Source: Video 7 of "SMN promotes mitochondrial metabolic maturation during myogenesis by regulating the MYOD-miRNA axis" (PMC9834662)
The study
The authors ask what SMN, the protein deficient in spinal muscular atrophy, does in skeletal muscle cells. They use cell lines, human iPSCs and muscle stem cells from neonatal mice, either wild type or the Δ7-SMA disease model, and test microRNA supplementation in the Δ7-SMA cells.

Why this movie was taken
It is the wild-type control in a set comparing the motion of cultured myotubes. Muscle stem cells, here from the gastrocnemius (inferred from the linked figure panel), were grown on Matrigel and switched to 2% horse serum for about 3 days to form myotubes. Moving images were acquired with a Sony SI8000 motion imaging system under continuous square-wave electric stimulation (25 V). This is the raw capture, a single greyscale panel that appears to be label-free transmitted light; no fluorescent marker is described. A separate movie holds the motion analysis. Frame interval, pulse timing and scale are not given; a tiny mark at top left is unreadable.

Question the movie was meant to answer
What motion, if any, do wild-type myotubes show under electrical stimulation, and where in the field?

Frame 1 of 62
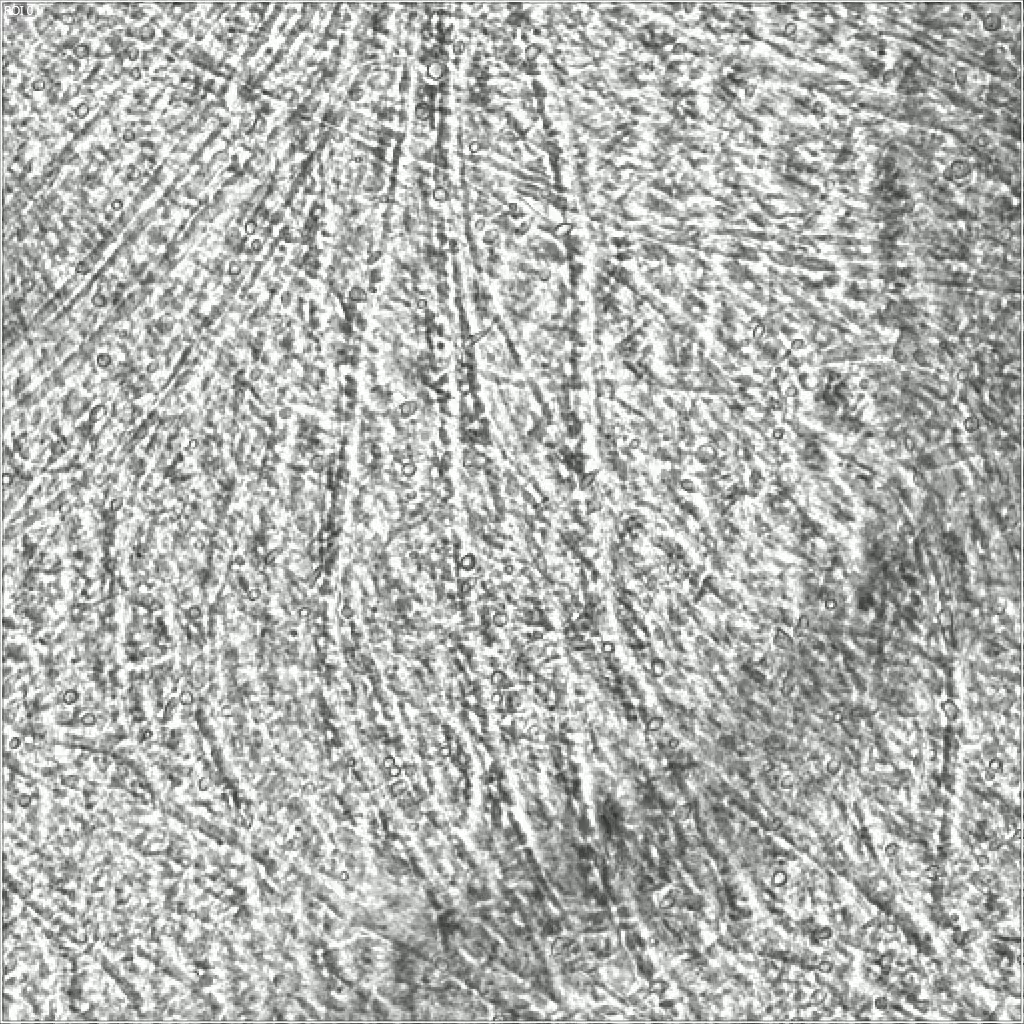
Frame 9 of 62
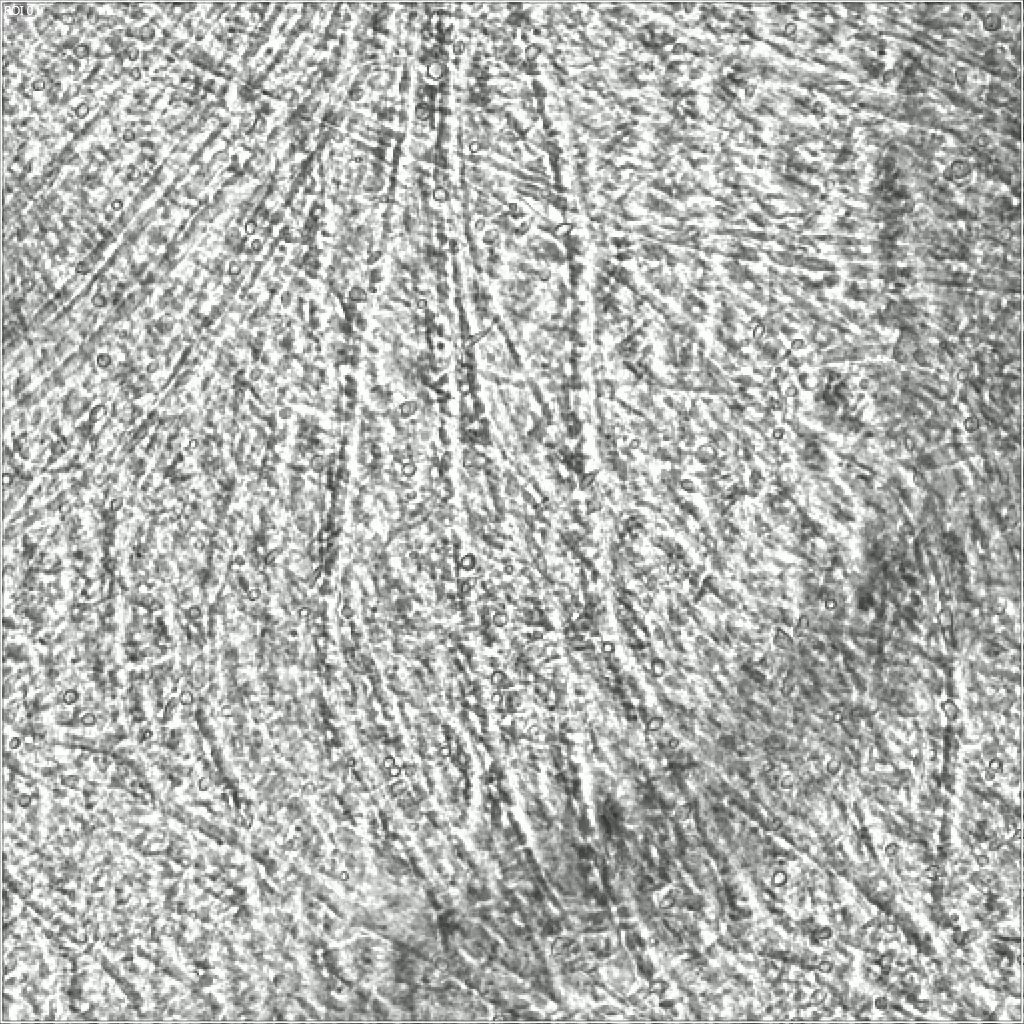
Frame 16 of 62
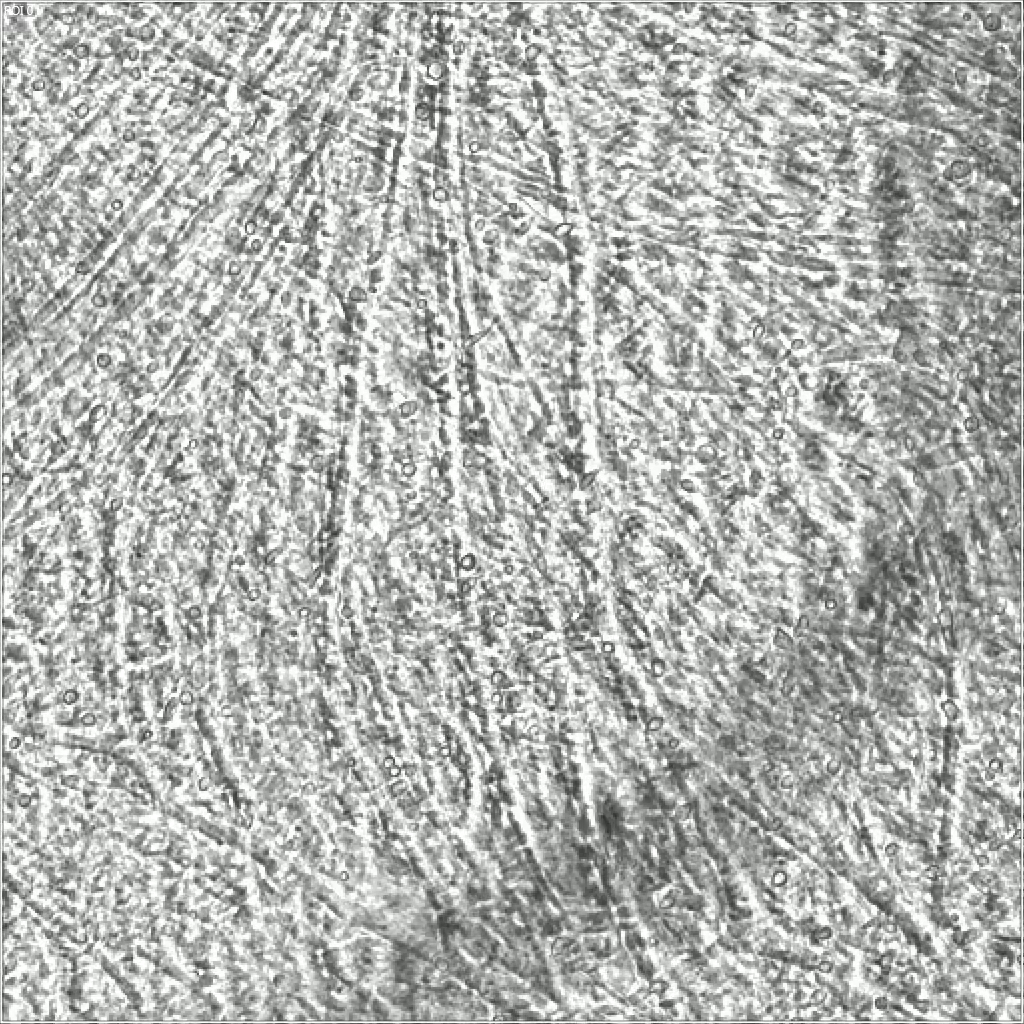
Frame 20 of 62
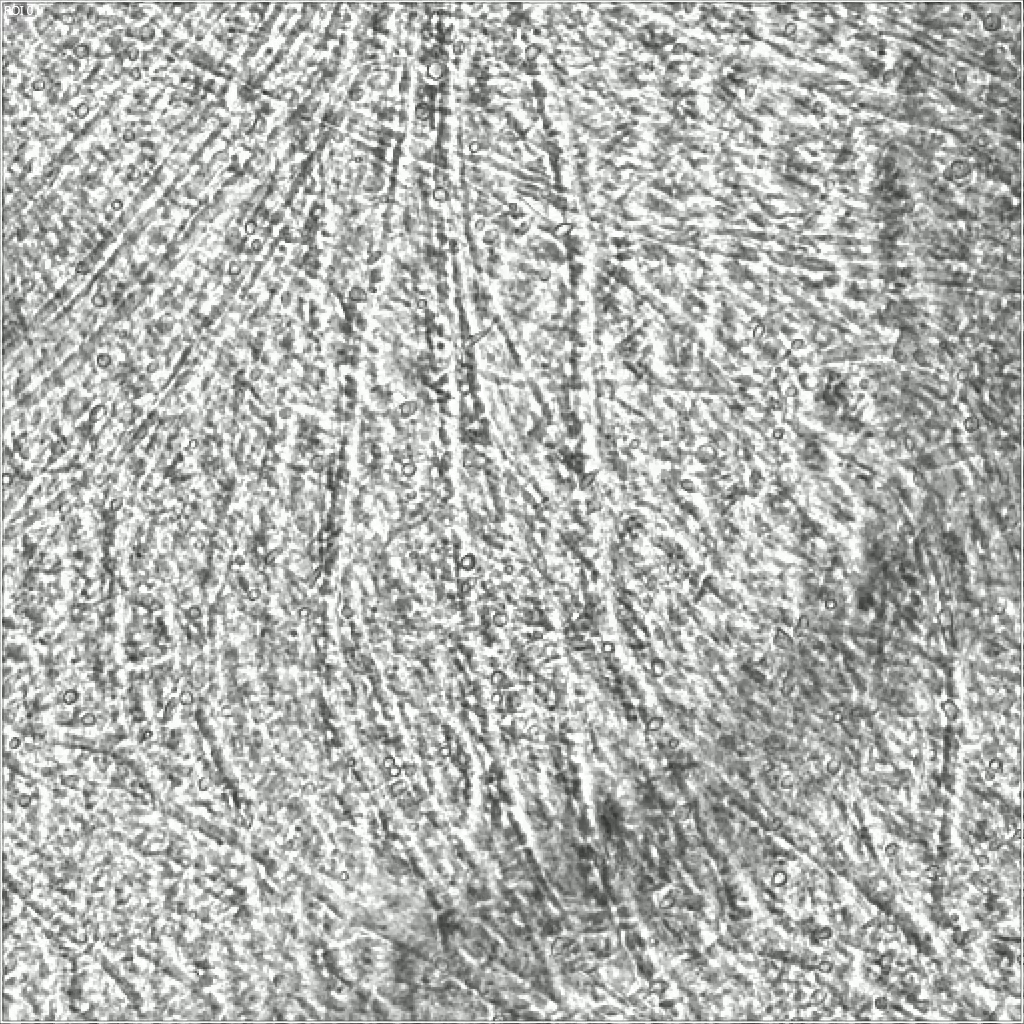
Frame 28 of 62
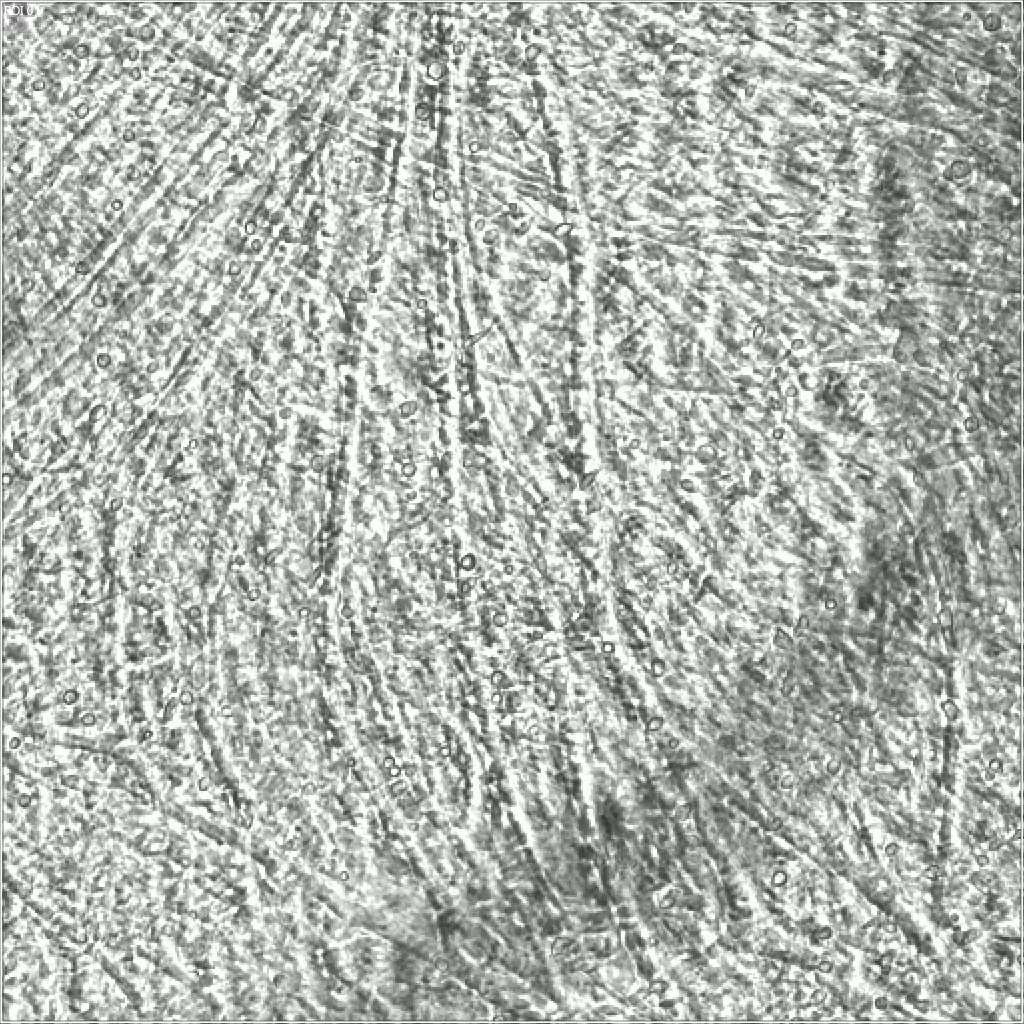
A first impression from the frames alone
All twitches may fall on one rhythm of about 5.5 frames, with every third beat recruiting more of the sheet. The notes time the twitches at about frames 17-18, 23, 29, 34, 40-41, 46, 50, 57 and 62 (onset). A single grid of roughly 5.5 frames fits these to within about one frame, and the broad contractions (17-18, 34, 50) are each the third beat. Run backwards, the grid puts a broad beat at about frame 1, which matches the relaxation-like movement in the first five frames. This would replace the picture of paced beats plus stray spontaneous ones with a 3:1 pattern. Possible causes: every pulse fires the excitable inner myotubes, while others recover only in time for every third one; or fast autonomous beaters are entrained at three beats per pulse. A non-biological cause is also plausible: if brief twitches are sampled at a period near 16/3 or 17/3 frames, only every third peak would be caught on a frame. The movement is too small to judge by eye in the sheets, so this rests on the displacement timings in the notes. The expected beats near frames 6-7 and 12 were not reported, and frames 6-11 are stored almost as repeats.

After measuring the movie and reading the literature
Extra muscle twitches between pulses; even rhythm unproven
In one wild-type muscle culture, four broad twitches come at the same spacing as the main beats in three other recordings, probably set by the stimulator, and six further twitches fall between or after them, but neither one even rhythm nor fuller recruitment on every third beat is established.

The missing tests come first. There is no trigger record, stimulator-off movie or full-rate capture, so what starts each twitch is untested. The proposed single rhythm was tested and not established: random intervals with equal scatter fit as well as the 5.6-frame grid in 22% of draws, and contraction onsets fit worse, p=0.58. Locking of extra twitches to the pulse gives p=0.09 and 0.20.

The twitches themselves are real. Optical flow, checked with imposed shifts, finds 9 of 9 reported movements in the inner myotubes and a relaxation in frames 1-6. The paper's motion map of the same field shows five clear off-pulse peaks, at 23, 28, 40, 56 and 61. The beats expected near 6-7 and 12 stay uncertain: the raw frames are near-copies there, and the map's weak peaks at 8 and 13 are no larger than probable relaxations.

Four broad beats fit a period of 16.35 frames. In 3 of 3 other recordings, shown in four movies and covering wild-type tibialis, untreated SMA and miR-treated SMA cultures, the main beat repeats every 16.35-16.6 frames. A shared period points to the stimulator, although the broad beats here were picked by size. Wild-type tibialis shows no large twitch between pulses in three cycles of its raw movie. Its motion map, however, has a small hump about 12 frames after each of three pulses, so some motion between pulses may be pulse-related.

Recruitment evidence conflicts. In the raw movie one long strand moves at 3 of 3 pulses and barely at 6 of 6 other twitches. The motion map does not repeat this: the strand is active at off-pulse frame 60 and weak at 32. Its three widest frames, 23, 40 and 61, are all off-pulse. Compression and sampling phase therefore limit any ranking by size. Timing agreement between the two files is weak evidence, because events are dense and frame-by-frame correlation is 0.18 or less.

The best reading is paced beats plus about two additional twitches per cycle in this one culture. Spontaneous origin is inferred. Figure S7H already plots an uneven, spike-rich wild-type trace, but it is not tied to this field, and the passages I read compare only maximal velocity. The nearest opened paper separates induced from spontaneous myotube contractions; partial pacing by autonomous activity is described in heart-like cells. What is left as new is a timing description in one culture. Phase resetting and selective recruitment need the original capture with its trigger.

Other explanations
(1) 3:1 locking, or a pulse that resets an autonomous rhythm. For: in 3 of 3 V7 cycles extras start 6.2-7.8 and 12.2-13.1 frames after the pulse; V2's hump near +12 in 3 of 3 cycles. Against: p=0.09 and 0.20; V8 phases 5.9-7.2 and 10.9-13.6; onset spacing uneven. About 20%. A second stimulus-linked event, such as another edge of the waveform, would give a similar phase; untested.
(2) A pulse every 5.5 frames, with some myotubes answering every third. Against: 3 of 3 other recordings beat at about 16.5 frames; no pulse record exists for V7. About 5%.
(3) Sampling or compression sets the apparent sizes. For: V8 and V7 rank the beats oppositely; V7 holds and blends frames. Against it as the whole account: in V7 the axial strand is silent or nearly so at 6 of 6 off-pulse twitches while A moves 0.12-0.36 px, but V8 does not repeat that. As the main cause of the broad/small contrast: about 35%; a contributor to sizes almost certainly. This concerns size and can coexist with the best explanation of timing.
(4) Codec artefact for the small twitches themselves. Against: five clear V8 off-pulse peaks. About 5%.
(5) Neural drive. Fig S7C,D: curare does not change maximal velocity in TA; its effect on these GA extras is untested. Low.

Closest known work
Nearest opened: PMC7712960 (passages). Same: iPSC myotubes contract spontaneously, as reported for satellite-cell myotubes, and contractions in step with stimuli are counted as induced, distinct from spontaneous. Differs: the passages read do not analyse extras falling between pulses.
PMC11371365 (passages opened): spontaneous contractions in human myotubes, one film followed by EPS-controlled contraction; EPS 1 Hz, 25 V. Differs: no between-pulse pattern in passages read.
PMC3930634 (passages opened): in mouse pulmonary-vein cardiac cells, spontaneous activity above 1.5 Hz makes pacing partial or absent or gives alternans, differing between neighbours. Closest mechanism; different cells and a calcium readout.
PMC3534077 (not opened; abstract): about 80% of C2C12 myotubes contract at 1 Hz.
Left as new: only the timing description in one culture; locking and selective recruitment are unproven.

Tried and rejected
Even 5.5-frame grid: no better than renewal intervals. Pulse locking: p=0.09, 0.20. V7-V8 frame-by-frame alignment: r 0.18 or less at every lag. Displacement under the V8 overlay: too noisy. Inner-to-outer ratios overlap: B/A 1.31-2.37 at pulses, 1.08-1.70 otherwise; C/A 1.35-2.60 and 0.64-1.86; neighbouring axial window 0.16-0.43 and up to 0.24. Recruitment on thirds: contradicted by V8. V8 beats at 8, 13 and 47 (heat 26, 31, 31): not separable by size from probable relaxations. Matching Fig S7G panels to V8 frames: failed by eye. Corrected from my first draft: V1 and V2 are one recording, and agreement within two frames between V7 and V8 is near chance, so neither is now counted as strong support.

